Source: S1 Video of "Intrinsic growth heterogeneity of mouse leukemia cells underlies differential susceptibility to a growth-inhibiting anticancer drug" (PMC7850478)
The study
The authors culture L1210 mouse lymphocytic leukemia cells in a "mammalian mother machine", film single-cell lineages over many generations, and ask how growth varies between cells in a constant environment and how this relates to the response to the anticancer drug Mitomycin C.

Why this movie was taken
It shows the cells in the device in standard culture medium; the caption mentions no drug. The view appears to be bright field only, in grey. The cells were made to carry a nuclear mVenus marker, but no fluorescence is seen in the frames provided. Single panel: a row of nine vertical growth channels, each 20 µm wide and high, with the rounded closed end at the top and the open end towards the medium trench at the bottom. Medium (RPMI-1640 with 10% serum, 37°C, 5% CO2) flows through the trench. The paper's imaging interval is 10 min; the frame count suggests about 20 min between distinct frames here. The printed clock runs from 0 to 9980 min. Scale bar 50 µm.

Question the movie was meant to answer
What do individual L1210 cells in the growth channels do over about a week in a constant environment?

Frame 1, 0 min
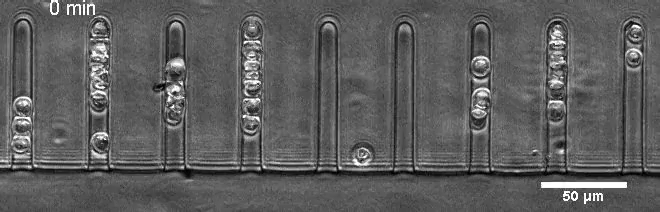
L1210 cells are mouse lymphocytic leukemia cells that grow in suspension, and here they sit in dead-end channels scarcely wider than a cell. Nutrients, serum growth factors and wastes should pass between cells and trench mainly by diffusion, so the cells are fed without being swept away. In rich medium this line typically doubles in roughly half a day: each cell builds mass, copies its DNA, rounds up and divides. In a mother machine, the cell at the closed end is retained while growth below it pushes surplus descendants out into the flow. A week could therefore cover a dozen or so generations, enough to ask whether sister lineages in one environment grow alike, stall or die.

At time zero, loading has seeded the channels unevenly. Two are empty, one holds a pair at its closed end, and others hold groups of about three to six cells, some packed into columns and flattened against their neighbours. Several groups have empty space above them, so no mother cell yet occupies the closed end there. Many cells are round with smooth outlines and look intact, though contrast from refraction cannot prove viability. The crowded cells are granular and hard to separate, and a single frame cannot show which are cycling. One cell lies outside the channels.

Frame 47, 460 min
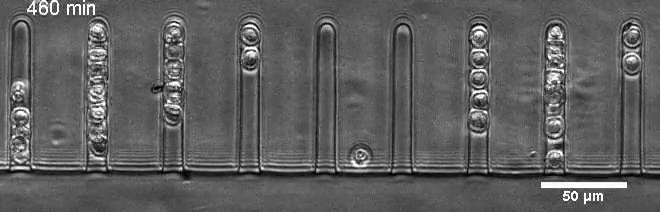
The lineages are proliferating, but out of step, as expected when 460 min is less than one typical cycle. In the seventh channel, the innermost cell elongates at 140 min and is two by 160 min; the group reaches five by 240 min and then holds at five. The pair in the last channel has not divided but looks somewhat larger, consistent with growth before mitosis.

In the third and seventh channels, the columns extended inward, so a cell now occupies each closed end. Growth and pushing probably drove this, perhaps with some crawling.

In the first channel, a cell appears to die in place. The innermost cell divides by 240 min and the two move inward; at 320-360 min a single swollen, dark cell without a refractile rim lies there, and by 400 min it has collapsed into a lumpy remnant. This suggests a leaking membrane, perhaps after a faulty division.

The fourth column reaches the mouth at 300-320 and again at 380 min, shortening each time, then drops to two cells between 440 and 460 min. With no debris left behind, expulsion into the flow is likelier than death. The two survivors are round and smooth, suggesting that the crowded cells' granular look came largely from compression and overlap.

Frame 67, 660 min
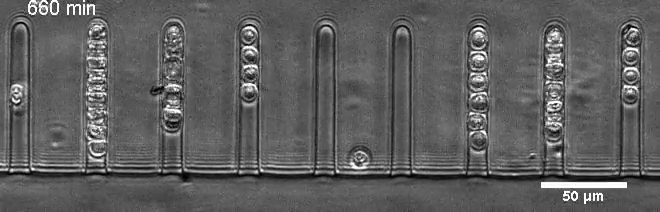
The pairs in the fourth and last channels have now divided, each becoming four smaller cells. In the last channel, the inner cell split by 560 min and its partner by 600 min; the fourth-channel pair split by 600 and 620 min. Partners dividing so close together would fit sisters inheriting similar size and cell-cycle state, but their ancestry is uncertain. The last pair had gone undivided for over 520 min, supporting the earlier reading of growth before mitosis. The seventh lineage gained a sixth cell by 500 min.

The second column is packing into flattened discs, probably because growth and division outpace its movement toward the mouth. The eighth lost its outermost cell by 480 min.

In the first channel, the three outer cells vanished between 480 and 500 min, probably washed out together. Only the collapsed cell stays behind, lumpy, motionless and without growth. That supports death rather than arrest, and shows that retention alone does not guarantee a proliferating lineage.

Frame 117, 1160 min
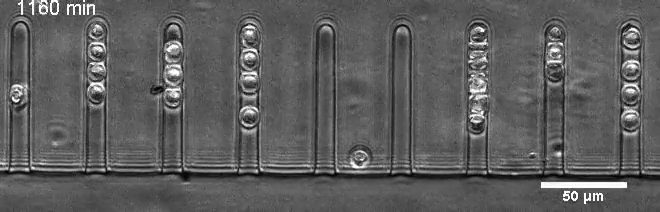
The lineages alternate between filling their channels and losing blocks of cells. The second column reached the mouth by 840 min, had shortened by 860 min, then split: at 1080 min the outer cells sit at the mouth, separated by a gap from the inner group, and by 1160 min only four round cells remain. Such collective departure without debris supports export into the flow rather than death. The eighth column lost most of its outer cells between 680 and 700 min.

At 1080 min, flattened cells in the second and eighth channels have free space below them, so compression against a full column cannot alone explain that shape. Cohesion, or active crawling in confinement, probably contributes and may help carry groups outward.

The fourth and last channels each keep four cells, which enlarge and spread out without dividing. About 500 min after division, this fits interphase growth. The first-channel remnant is unchanged, as expected of a dead cell.

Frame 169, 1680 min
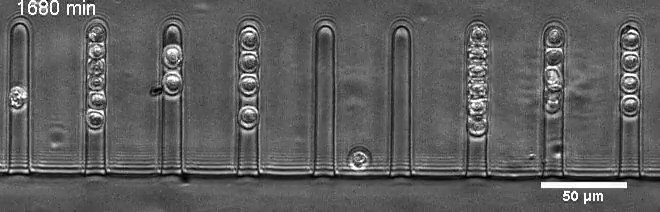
The cells are completing further asynchronous cycles, with divisions partly masked by export. In the second channel, the outermost of four cells leaves between 1440 and 1460 min, then all three survivors divide: the middle one by 1500, the innermost by 1520 and the outermost by 1600 min, giving six. In the third, the large inner cell divides by 1320 min. The two outer cells separate and leave between 1420 and 1440 min, while the remaining pair, probably sisters, enlarges.

The fourth and last channels end with four cells again, but after both division and loss. In the last, the outermost cell leaves between 1160 and 1180 min, the inner one becomes two by 1220 min, and a further division and loss restore four by 1320 min. In the fourth, cells divide between 1180 and 1220 min as the outermost leaves. These rounds come about 10-11 h after the previous ones, close to the expected doubling time.

The eighth lineage grows from three to four cells. Its granular, pressed cells at 1420 min look round and distinct by 1520 min, so that texture is reversible. The first-channel remnant becomes more knobbly without growing, as a dead cell might while it degrades.

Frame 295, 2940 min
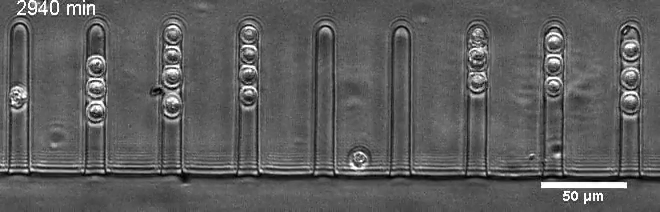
The lineages keep renewing themselves over about 21 h, roughly two typical cycles, but cell number hardly rises because export offsets division. The third channel shows this best. Both cells of its pair have divided by 1780 min and the outer two daughters are gone by 1800 min; the two left behind divide by 2380 min. The four enlarge together until the outermost leaves by 2860 min, and the innermost divides by 2920 min. Its inner line thus divides every 8-10 h.

The fourth channel catches export in progress: at 2260 min a pair of cells sits at the mouth across empty channel, and by 2280 min it has gone and the innermost remaining cell has divided, refilling the closed end. Three large cells give way to four small ones again between 2780 and 2840 min.

The seventh column packs tightly and reaches the mouth at 2000, 2140 and 2500 min, then falls to about three cells by 2880 min. The second declines from six to three and vacates its closed end, so the innermost position does not guarantee a fixed mother cell. Its granular inner cells look smooth by 2720 min, arguing against widespread death. The first-channel remnant shows no growth.

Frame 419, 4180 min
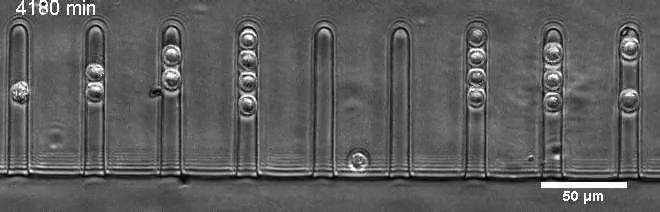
The lineages keep cycling, yet each channel ends with only two to four cells, so export still matches or exceeds division. The third channel completes two rounds. Its pair divides at 3480 and 3540 min, the outer two daughters leave by 3640 min, the remaining two divide at 4020-4080 min and again the outer daughters go, by 4100 min. About 9 h separates these inner divisions. The fourth shows the same turnover: one cell leaves by 3420 min, and the innermost divides by 3440 min.

The seventh column packs into about six flattened cells by 3760-3960 min, then holds four smooth, round ones, so its granular state is again reversible.

The second channel's pair creeps outward until about 25 µm of the closed end is empty. By 4180 min the outer cell has gone and two smaller, touching cells remain, probably newborn sisters, so the rough inner one may be blebbing as it leaves mitosis. Between 4160 and 4180 min this innermost position has already moved 7 µm back inward. The same cycle of creep, division and return ran at 3580-3720 min.

The columns seen stop well short of the mouth, so simple overflow seems insufficient. The dead first-channel cell slips only about 2 µm, between 4080 and 4100 min, so passive displacement exists but here is small.

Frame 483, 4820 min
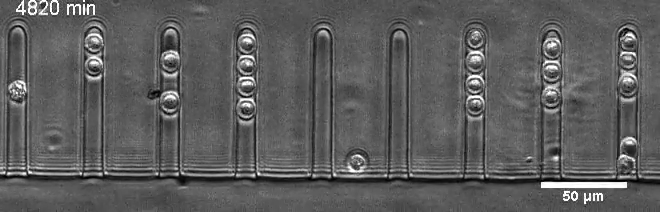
The lineages are still dividing and exporting at similar rates, and the last channel captures both. Its two large cells become four smaller ones by 4240 min, and three remain by 4340 min. At 4820 min there are three inner cells plus a separate pair at the mouth, implying at least two new divisions unless cells entered from the trench. That is about 10 h after the previous round, again matching the cycle estimate. The pair is leaving across empty channel, which supports crawling or drift over simple overflow.

The second channel's cells finish returning to the closed end by 4220 min, some 22 µm in an hour, so columns can move inward as fast as outward. The pair then creeps out again; the outer cell divides by 4680 min and its daughters leave by 4720 min, and the inner one divides by 4740 min and its daughters regain the closed end by 4800 min. Edge roughness comes and goes on the inner cell without stopping its division, so it does not mark death; blebbing is possible. In the third, both cells divide by 4520 min and the outer daughters are gone by 4540 min. The seventh goes from three cells to five between 4500 and 4600 min, then loses one.

The dead first-channel cell jitters by up to about 5 µm around 4400-4800 min, in both directions, so local fluid movement or contact with the walls can displace an inert body over that distance.

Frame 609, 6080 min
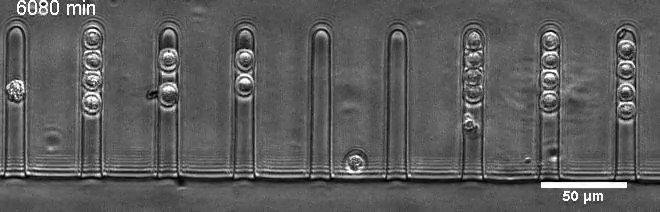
A cell dies in the seventh channel while its neighbours keep growing. The outermost cells there turn dark at 5700-5720 min, about when they divide. The outermost then lies dark and without a refractile rim until 5780 min, and by 5820 min has shrunk to a knobbly body below four granular cells. Loss of the rim before shrinkage suggests membrane leakage, as in the first channel. The corpse then stays put for over 4 h, supporting export rather than death where cells vanished cleanly.

Elsewhere the lineages keep cycling, and the third channel resolves two generations. Its outer cell drifts to the mouth and is gone by 5060 min; the large inner cell divides by 5080 min. The inner sister divides by 5640 min and the outer by 5700 min, and the outer pair of daughters leaves by 5820 min. So these likely sisters divide about 9-10 h after birth and within an hour of each other. The second channel's pair divides to give four by 5280 min, refilling a closed end it had vacated, then five by 5840 min before losing one. In the eighth, three cells become six by 5000 min, then the outermost are gone by 5020 min.

The first-channel remnant is unchanged.

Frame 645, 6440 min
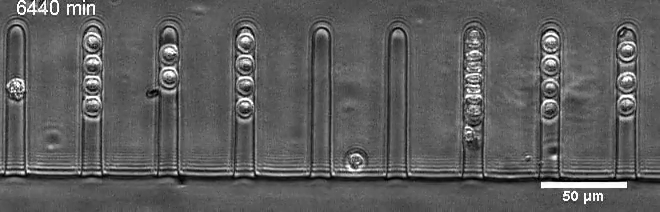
The likely sister pair in the third channel now divides almost in step. The outer cell travels toward the mouth and is replaced there by two smaller cells at 6200 min, so it probably divided on the way. Its inner partner becomes two by 6220 min, when the mouth pair has gone. This comes about 9-10 h after the pair appeared, again matching the cycle estimate. Because empty channel opened behind the departing cell, the inner cell cannot have pushed it out by contact; crawling or drift fits better.

The fourth channel's two large cells likewise become four between 6220 and 6260 min, and the new innermost cell refills the closed end that its mother had vacated. The eighth loses one cell and regains one, probably by division. In the second channel, the four large cells divide around 6340 min, when two cells are already at the mouth; four smaller ones remain by 6400 min.

The seventh column packs into more, flatter cells and shifts the knobbly corpse slightly outward. It has persisted for over 10 h, further separating death from clean export. The first-channel remnant has not changed either.

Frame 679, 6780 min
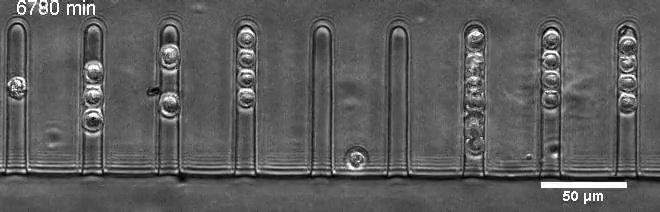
The lineages keep renewing themselves, and the fourth channel catches export in progress. Its four cells fall to three by 6580 min. One then crosses empty channel toward the mouth by 6680 min and is gone by 6700 min, while the large pair left behind becomes four smaller cells by 6760 min, so both divided. That is about 8.5 h after the previous round, at the short end of the cycle estimate. In the last channel one outer cell leaves and the other two divide, giving four smaller cells by 6640 min.

The third channel's likely sisters separate by 6560 min and enlarge without dividing, consistent with interphase. The second loses one cell, and the remaining three shift outward from the closed end, which growth there cannot explain.

In the seventh channel, the lengthening column pushes the corpse to the mouth; it disappears between 6720 and 6740 min, after nearly 16 h. Contact pushing and independent movement may therefore both drive export, and clean departure alone does not prove viability. The first-channel remnant has not changed.

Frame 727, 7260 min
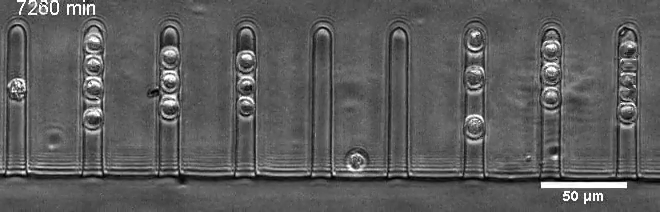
The lineages complete another asynchronous round, again offset by export. In the third channel the outer sister divides by 6800 min and the inner by 6840 min, about 10 h after they appeared. One of the four is gone by 6880 min, and the remaining three enlarge without dividing. In the second channel, three large cells drift outward and then all divide: at 6880-6900 min six cells are present, two of them at the mouth, and by 6920 min those two have gone and four smaller ones line the closed end. The column moves about 18 µm inward within an hour. Departure from the closed end is thus reversible, and division marks the turn.

The last channel's three cells become about five by 7260 min, some 10-11 h after its previous round. The new cells are squeezed between round neighbours despite free space below, so flattening can follow division directly. The seventh column does the reverse: about six packed, granular cells give way to five round ones by 6940 min and three by 6980 min. The survivors then enlarge and spread apart.

The first-channel remnant has not changed.

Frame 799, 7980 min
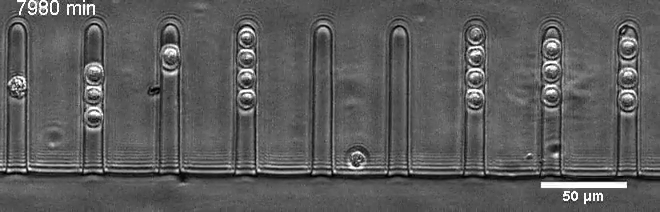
The lineages continue to divide and export, and the fourth channel gives two clear rounds. Two cells left there divide at 7260-7300 min to give four; these enlarge, two leave by 7720 min, and the remaining large pair becomes four between 7760 and 7840 min. These rounds come about 9 h apart, in line with the earlier estimate. The seventh column packs into granular cells at 7860 min, then returns to four round ones, suggesting another round with loss.

In the second channel, division at 7420-7440 min is followed by return toward the closed end. The new pair then drifts roughly 20 µm outward between 7520 and 7760 min, opening empty channel behind it, and rests there until its outer cell divides by 7960 min. Division there cannot have pushed them, so crawling or slow drift fits better.

The third channel divides at 7420-7460 min and keeps two cells. The outer one moves away and becomes two by 7960 min, and both have gone at 7980 min, leaving a single large cell. With so few cells retained, export alone could extinguish a healthy lineage. The last channel's cells fall to three by 7620 min, which enlarge for more than 11 h without dividing, longer than its usual interval. The first-channel remnant has not changed.

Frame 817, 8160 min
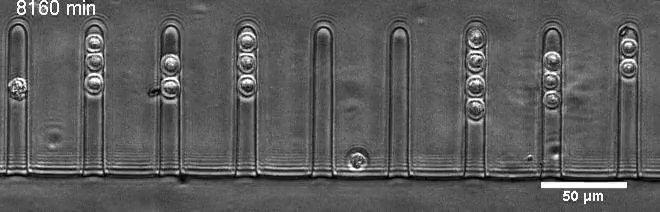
The third lineage pulls back from possible extinction: its single large cell is replaced by two smaller ones by 8000 min, and the likely sisters then enlarge and drift slightly outward together, leaving the closed end empty.

The second channel shows division itself. After the outermost cell leaves by 8020 min, the large inner cell elongates by 8100 min and is two cells by 8120 min, probably passing through anaphase and cytokinesis. Its partner moves inward over the same period instead of being pushed out, and the column travels about 22 µm in an hour to finish at the closed end. Both original cells look granular at 8100 min, including the undividing partner, then smooth again. That reversible state may accompany contact and crawling, although passive flow could also shift the group. The dividing cell was born near 7440 min, so its cycle lasted about 11 h.

In the last channel, three large cells give way to two small ones by 8080 min, a division with loss that comes 13-14 h after the previous round, so this line may be slowing. In the eighth, the outermost cell divides by 8060 min and the middle one by about 8140 min, while the innermost stays large. The fourth loses one cell cleanly, and the seventh's four enlarge without dividing. The first-channel remnant has not changed.

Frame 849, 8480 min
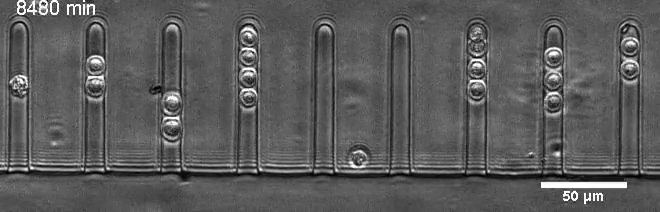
The fourth lineage shows how division and export can mask each other. Its three cells enlarge and the outermost moves away by 8320 min; by 8360 min four smaller cells occupy the inner channel and a pair sits near the mouth. All three therefore probably divided within about 40 min, roughly 8–10 h after the previous round, and close relatives can stay nearly synchronous. The mouth pair is gone by 8440 min, so a net change from three to four conceals three divisions and two exits, supporting the earlier inferences of hidden loss.

The third channel's likely sisters drift outward together, opening more empty channel behind them and still undivided about 8 h after appearing. The second channel's outer cell detaches by 8440 min and is gone by 8480 min. Neither movement fits simple overflow.

In the seventh channel, two small, granular cells replace the innermost one, probably through division, while at least one other leaves. The eighth and last lineages enlarge without dividing. The first-channel cell has not grown for about 133 h.

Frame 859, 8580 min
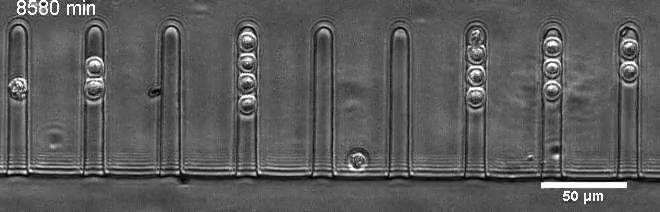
The third lineage leaves its channel, so export has extinguished a dividing lineage with no sign of death. Its two large cells are still present at 8520 min. The outer one looks divided at 8540 min, and by 8560 min two smaller cells sit slightly nearer the closed end, so the inner one has probably divided too while the outer daughters left. This is about 9 h after the pair appeared, on the same schedule as before. By 8580 min the channel is empty, without debris.

The innermost cell must have travelled roughly 40 µm to the mouth in about 20 min, far faster than the earlier slow drift. Neighbouring columns barely move over this last step, which argues against a device-wide flow pulse. Rapid amoeboid crawling or a local flow disturbance could explain it.

In the eighth channel, three cells shift several micrometres inward by 8520 min, again showing that movement is reversible. The fourth lineage's four cells spread slightly, consistent with growth. In the seventh, one of the probable new daughters becomes smooth while the innermost stays small and granular. The first-channel remnant has not changed.

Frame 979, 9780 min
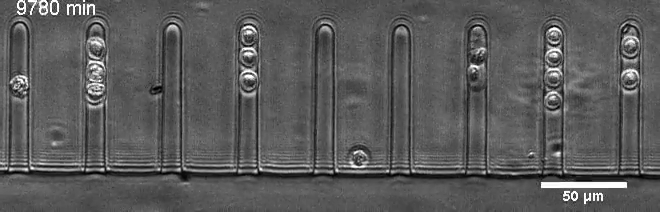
The seventh lineage, which has proliferated for days, collapses through repeated death without added drug. Its outermost cell swells and darkens at 8980-9020 min, is shrunken debris by 9040 min, and is gone by 9120 min. Three smooth cells then enlarge and divide between 9400 and 9480 min. The outer daughters leave, and the last two cells, probably sisters just born to the innermost cell, are smooth at 9500 min but lose their refractile rims by 9520 min. They stay dark and unshrunken until about 9620 min, then collapse into remnants beside pale material. Rim loss before shrinkage suggests leaky membranes and diluted contents, hence lytic or late apoptotic death. Death of a sister pair within an hour of birth fits damage inherited from the mother or a faulty mitosis, though local stress remains possible.

The medium has not failed generally. The eighth channel has four cells by 9060 min, and three enlarged ones give way to four smaller cells by 9560 min. The fourth renews itself on its usual schedule. In the last, two cells divide at 9020 and 9160 min, then two leave by 9680 min; the second divides at 9080 min. Both of these inner cells took about 16 h, so some lines have slowed while the fourth has not. The first-channel remnant has not changed.

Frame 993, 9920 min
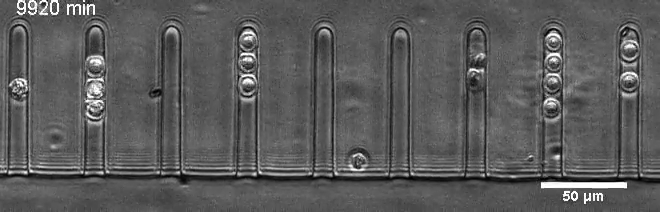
The second lineage travels outward as a unit, without growing or dividing. Its three cells keep contact and hold nearly the same total length, yet they move roughly 8–9 µm toward the mouth, mostly after 9880 min, leaving the closed end empty. Growth behind them therefore cannot be pushing. Because the other columns barely move relative to their channels, a device-wide flow pulse is unlikely; local pressure or fluid leakage remains possible. Confined leukocytes can migrate with little adhesion, using cortical contraction and blebs, so the outermost cell's broad, smooth outer rim could be a leading edge, though this is a guess. Contact or cohesion would then keep the trio together.

The two dead cells in the seventh channel stay shrunken with no recovery, supporting irreversible death, and nearby lineages show no new deaths. The fourth, eighth and last lineages keep three, four and two smooth cells without dividing, consistent with interphase. The first-channel cell has not grown for about 157 h.

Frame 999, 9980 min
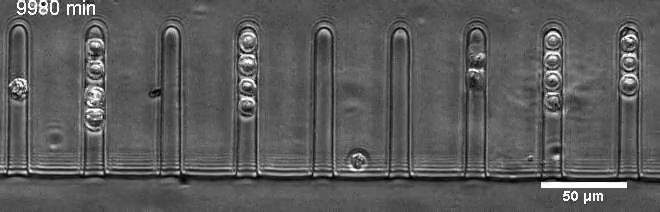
Three lineages divide within about 40 min at the end of the week, so the medium still supports proliferation beside the two unchanged dead cells. In the last channel the inner cell becomes two smaller ones by 9960 min. By 9980 min the outermost cell of the fourth and the innermost of the second do likewise. Their cycles differ, though: the fourth-channel cell divides about 9 h after its channel's last round, whereas the inner cells of the second and last took about 15-16 h, each for the second time running. In a shared medium this points to slow growth passed on within a lineage, or to local conditions in those channels.

The second channel's trio moves outward about another 4 µm by 9940 min, then stops before the division. One daughter then appears about 15 µm nearer the closed end, while the outer two cells, granular since 9480 min, barely move. Division along the channel, followed by daughter separation or crawling, can thus repopulate the closed end without pushing the column outward.

The eighth's outermost cell shifts inward a few micrometres and roughens, undivided. Four lineages remain productive, the third ended by export, and the first and seventh by death.

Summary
L1210 cells grow, round up and divide in dead-end channels, fed mainly by diffusion from the trench, while surplus cells leave into the flow. Seven channels were seeded at 0 min. Once the crowded columns thinned out, most held only two to six cells for the rest of the week, because export roughly balanced division. The innermost line can be followed for many generations: in the third channel it divided 14 times from 1320 to 8560 min, and in the fourth 17 times from about 600 to 9490 min, both averaging about 9.3 h (range roughly 8-10.5 h), slightly shorter than the about 10.5 h reported for L1210 cells elsewhere (PMC7355023). Export often hid division: at 8320-8360 min the fourth channel's three cells all divided, and two daughters then left.

Lineages met different fates. In the first channel a cell lost its refractile rim at 320-360 min and collapsed by 400 min; the others washed out by 500 min, leaving only this remnant. The third channel emptied by 8580 min without debris. In the seventh, cells died in place at 5700-5820 min, 8980-9040 min and, ending the lineage, from 9520 min. The second, fourth, eighth and last still held dividing lineages near 9980 min.

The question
The movie largely answers this. In a shared, nominally constant environment, most lineages grow and divide for about a week, out of step with other channels, while a few die or leave. They do not all grow alike: the innermost cells of the second and last channels first cycled in about 9 and 10 h, then slowed to 11-16 h after about 7300 min, while the fourth kept its pace. The frames at 8580 and 9780 min show loss by export and by death, and 9980 min shows division continuing beside the dead cells.

Growth rates are not measured here, and complete pedigrees are not resolved, because cells leave between frames. Without fluorescence or a drug, the movie says nothing about cell-cycle phase markers or Mitomycin C response.

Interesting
1. Columns move with the cell cycle. In the second channel they repeatedly crept outward as cells grew, then returned 15-22 µm to the closed end within about an hour of division (for example 4160-4220, 8080-8140 and 9040-9100 min); the fourth did the same over 6-8 µm. Growth cannot pull a column inward. The dead first-channel cell moved at most about 5 µm, so larger moves probably need living cells, by confined amoeboid migration or altered fit to the walls, though local flow remains possible. Inert beads, and inhibitors of myosin II or actin, would separate these.

2. Deaths clustered in the seventh lineage, and the final pair were probably sisters that died within an hour of birth. The deaths are fairly certain; their cause is not. Inherited damage, faulty mitosis or a bad channel are possible. Annexin V and a membrane-impermeant dye, with full pedigrees, would test whether death clusters by kinship or by position.

3. Likely sisters often divided within an hour, as in the third channel at 5640-5700 and 6200-6220 min, and slow cycles recurred over successive generations in two channels. Inherited size or cell-cycle state could explain both; in other cells, interdivision times are correlated between relatives (PMC9822260). Faster imaging with the nuclear marker could compare sisters, cousins and unrelated neighbours.

